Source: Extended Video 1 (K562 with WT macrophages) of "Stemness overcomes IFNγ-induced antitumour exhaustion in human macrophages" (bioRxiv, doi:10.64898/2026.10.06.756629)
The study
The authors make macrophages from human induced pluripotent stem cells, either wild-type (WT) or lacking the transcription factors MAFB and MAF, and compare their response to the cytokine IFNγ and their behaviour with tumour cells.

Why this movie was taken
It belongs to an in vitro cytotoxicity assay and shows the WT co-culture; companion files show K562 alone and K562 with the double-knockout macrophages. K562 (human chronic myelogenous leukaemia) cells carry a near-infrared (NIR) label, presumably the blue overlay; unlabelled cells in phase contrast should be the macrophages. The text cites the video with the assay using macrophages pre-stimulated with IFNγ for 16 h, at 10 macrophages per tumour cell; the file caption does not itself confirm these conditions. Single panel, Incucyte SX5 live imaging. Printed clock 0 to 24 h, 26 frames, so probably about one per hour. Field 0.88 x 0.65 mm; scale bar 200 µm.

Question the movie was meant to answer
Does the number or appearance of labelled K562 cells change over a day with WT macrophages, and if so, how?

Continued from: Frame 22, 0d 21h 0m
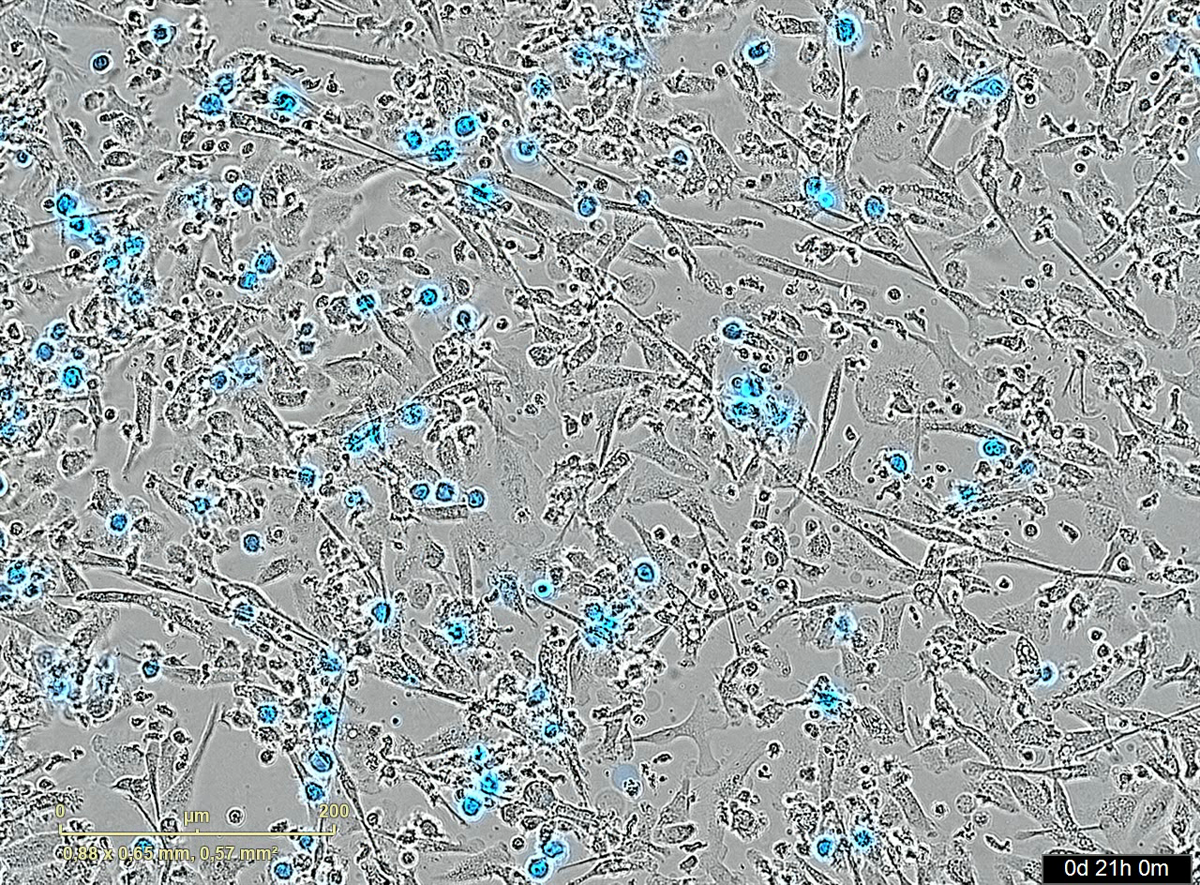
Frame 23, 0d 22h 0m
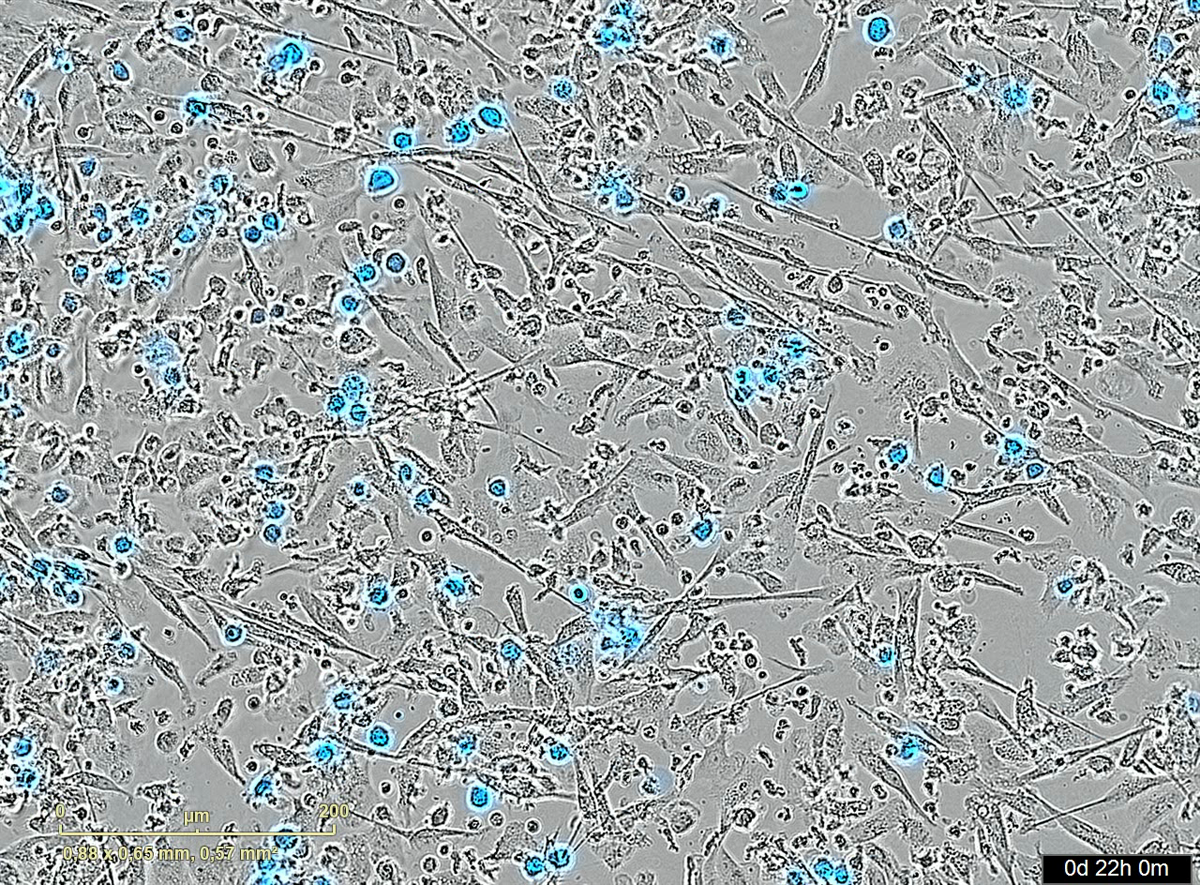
The damaged K562 cell in the upper left-centre is probably not recovering: its pale, speckled patch persists for a third hour, now wide and granular with no crisp outline. It still touches a round labelled cell, and the apparent pair lies about 50 µm from its former place, with the two having changed sides. Moving together suggests they are bound, either to each other or to a shared macrophage, though after an hour their identity is only probable. A corpse stuck to a macrophage and one inside it would look alike.

The very faint, smooth bubble in the lower centre also persists, about 25 µm away among small unlabelled bodies. Its size and label have hardly changed, so it has neither ruptured further nor been visibly engulfed.

Intact K562 cells keep regrouping: the ragged left-centre cluster opens into distinct round cells, its neighbouring row scatters, and the central-right cluster loosens, so crowding explains much of their raggedness. Labelled cells are again present near the upper right edge, which supports movement across the boundary rather than killing. Numbers stay roughly steady.

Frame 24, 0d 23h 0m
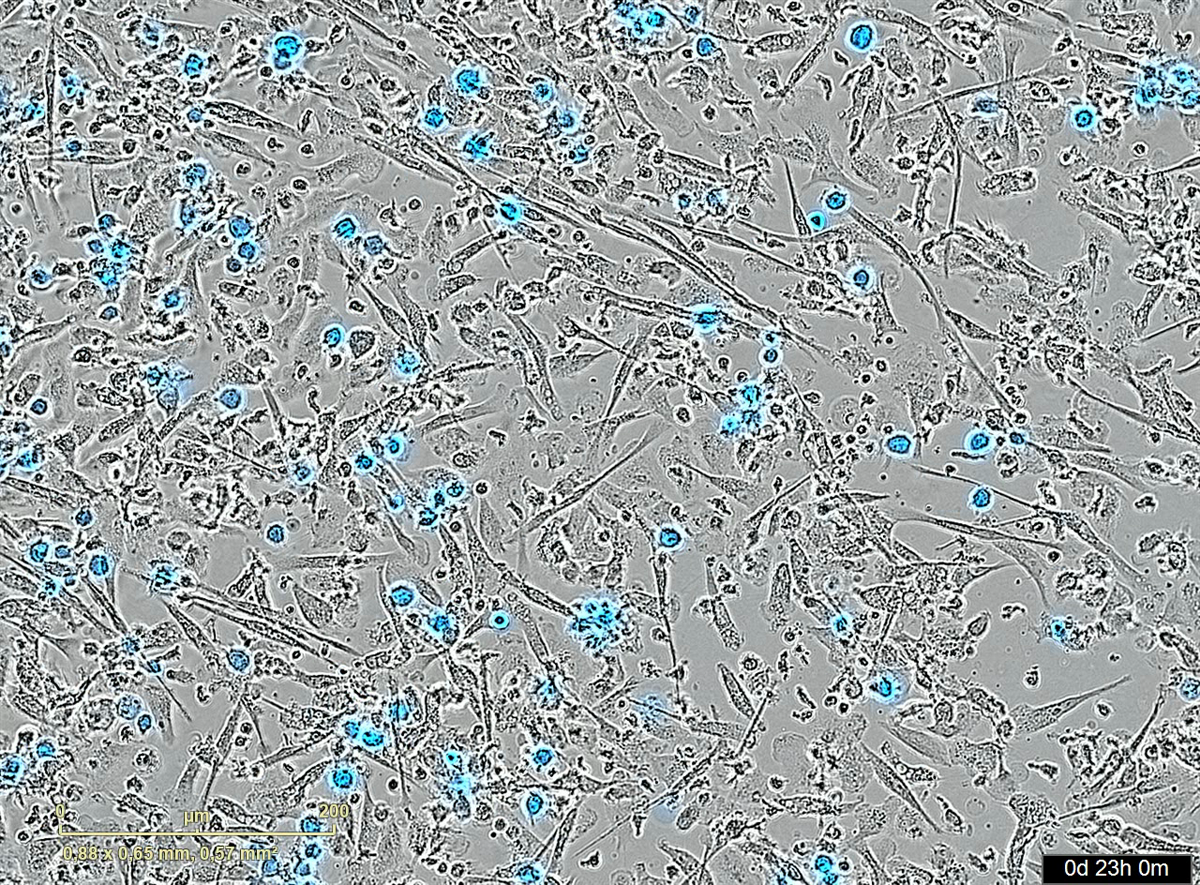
The damaged K562 cell in the upper left-centre is probably still disintegrating. For a fourth hour its label has no crisp outline, and it now trails as a faint haze beside a small bright cell and a pale oval body among granular unlabelled cells, about 20–25 µm from its last place. Leaking contents or spreading by a macrophage would both fit, and uptake is still not traceable.

A very faint body persists in the lower centre, probably the same corpse carried about 25 µm. A second pale, speckled, poorly outlined body now lies above it, another candidate for death, though its origin is unclear.

Strongly labelled K562 cells keep regrouping: the lower-central patch becomes a compact, ragged cluster, while the central-right group tightens and two small labelled cells lie just outside it. The dense group at the left edge is largely gone and labelled cells accumulate at the upper right edge, so boundary crossing may explain both. Overall numbers stay roughly steady, without the growth expected from a day of unchecked division.

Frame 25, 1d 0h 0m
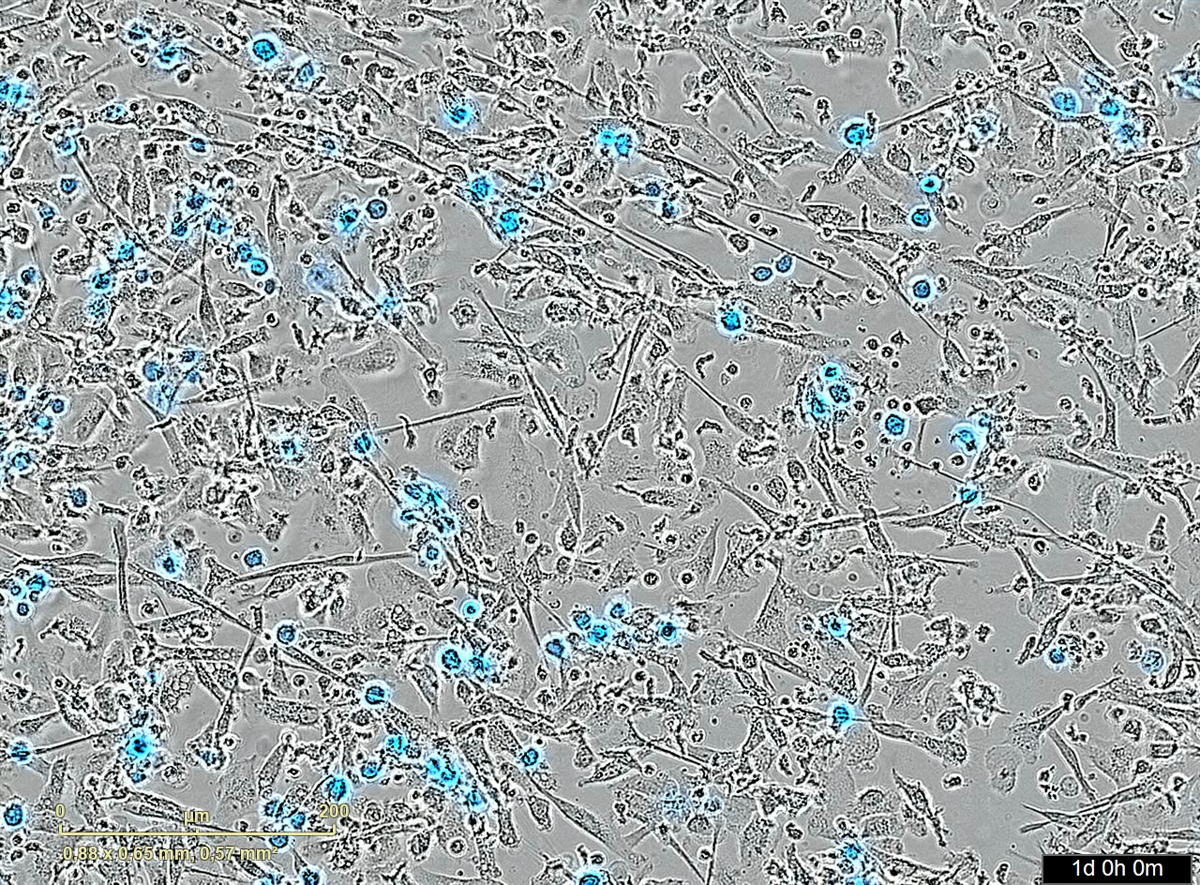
The day ends with the K562 population held at or slightly below its starting number: most labelled cells are intact, and a minority look damaged. The compact lower-central cluster opens into a row of about five distinct cells, and the probable central-right group, now about 60 µm away, also separates into individual cells. The left-centre group instead packs tightly, so raggedness again mostly reflects reversible crowding.

The damaged upper left-centre cell probably does not recover. For a fifth hour its label lacks a crisp outline, and it now forms an angular smear against unlabelled cells, which fits remnants spread on or inside a macrophage. Another pale patch appears higher up. In the lower centre a pale, speckled body remains, but which earlier corpse it is cannot be told.

WT macrophages therefore did not clear K562 cells within 24 h, but the K562 cells did not grow either. In the companion fields, K562 alone roughly doubled over the day and K562 with the double-knockout macrophages were almost all gone. The macrophages probably restrain K562 here, through slowed division, swelling deaths that offset births, or both.

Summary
Human macrophages can restrain tumour cells by engulfing them or through secreted factors, while K562 cells divide unless slowed or killed. Within the first 3 h the unlabelled cells, presumably macrophages, spread from compact discs into long spindles, and they remained a shifting network around the K562 cells all day. K562 cells repeatedly gathered into ragged groups and separated again: a jagged cluster at 10 h had resolved by 11 h, and another at 15 h had opened by 17 h. Raggedness therefore mostly reflected crowding or contact. A minority of K562 cells died, probably by swelling. The clearest was round at 6 h, bulged at 7 h, became a smooth bubble with a dense core by 9 h, kept its full label to 13 h, then lost about four fifths of it by 14 h, as rupture would produce. About eight pale cells were visible at 11 h. Other remains persisted for hours, such as a speckled body from 15 to 20 h and a smear from 20 to 24 h. No complete engulfment could be followed. Labelled cells went from about 110 to about 90.

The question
Labelled K562 number stays flat or falls slightly over 24 h (about 110 to 90, with clustering hiding some cells). In the companion fields, counted the same way, K562 alone rises from about 80 to 155, while K562 with double-knockout macrophages falls from about 67 to almost none, most of it between 10 and 16 h. WT macrophages thus neither clear the population nor let it expand. Appearance changes too: most K562 cells keep strong label but become more clustered, and a minority turn pale, ballooned or smeared, especially from 9 h. The same bubble-and-core form is widespread in the double-knockout field by 8 h and was not seen in the K562-alone frames examined, so it probably marks macrophage-induced death that is rare here. Whether slowed division or death accounts for most of the missing growth cannot be told, because overlap, movement across the edge, hourly sampling and one field per condition prevent tracking every cell.

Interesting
1. A K562 cell held a swollen bubble and undiminished label for about six hours, then lost most of it within one hour, without visible engulfment. This suggests lytic death with late rupture; swelling and membrane rupture characterise such death in other cells (PMC11564778). The sequence is fairly certain for this cell; its trigger is not. A death dye, with blockade of TNF or of gasdermin and necroptosis pathways, imaged every few minutes, would test it.

2. K562 groups compact and loosen within hours, often beside macrophage processes. Macrophages may pull on them through actomyosin. Reversible clustering is fairly certain; its cause is not, since K562 cells also group when alone. Myosin inhibition with a macrophage membrane marker would test it.

3. Probable K562 corpses lie for hours without visible engulfment, such as the speckled cell in open space at 20 h. Corpse clearance may be slow, or the cells may be swollen but not yet displaying "eat-me" signals. Confidence is moderate. Annexin V and a pH-sensitive label would separate exposure from digestion.

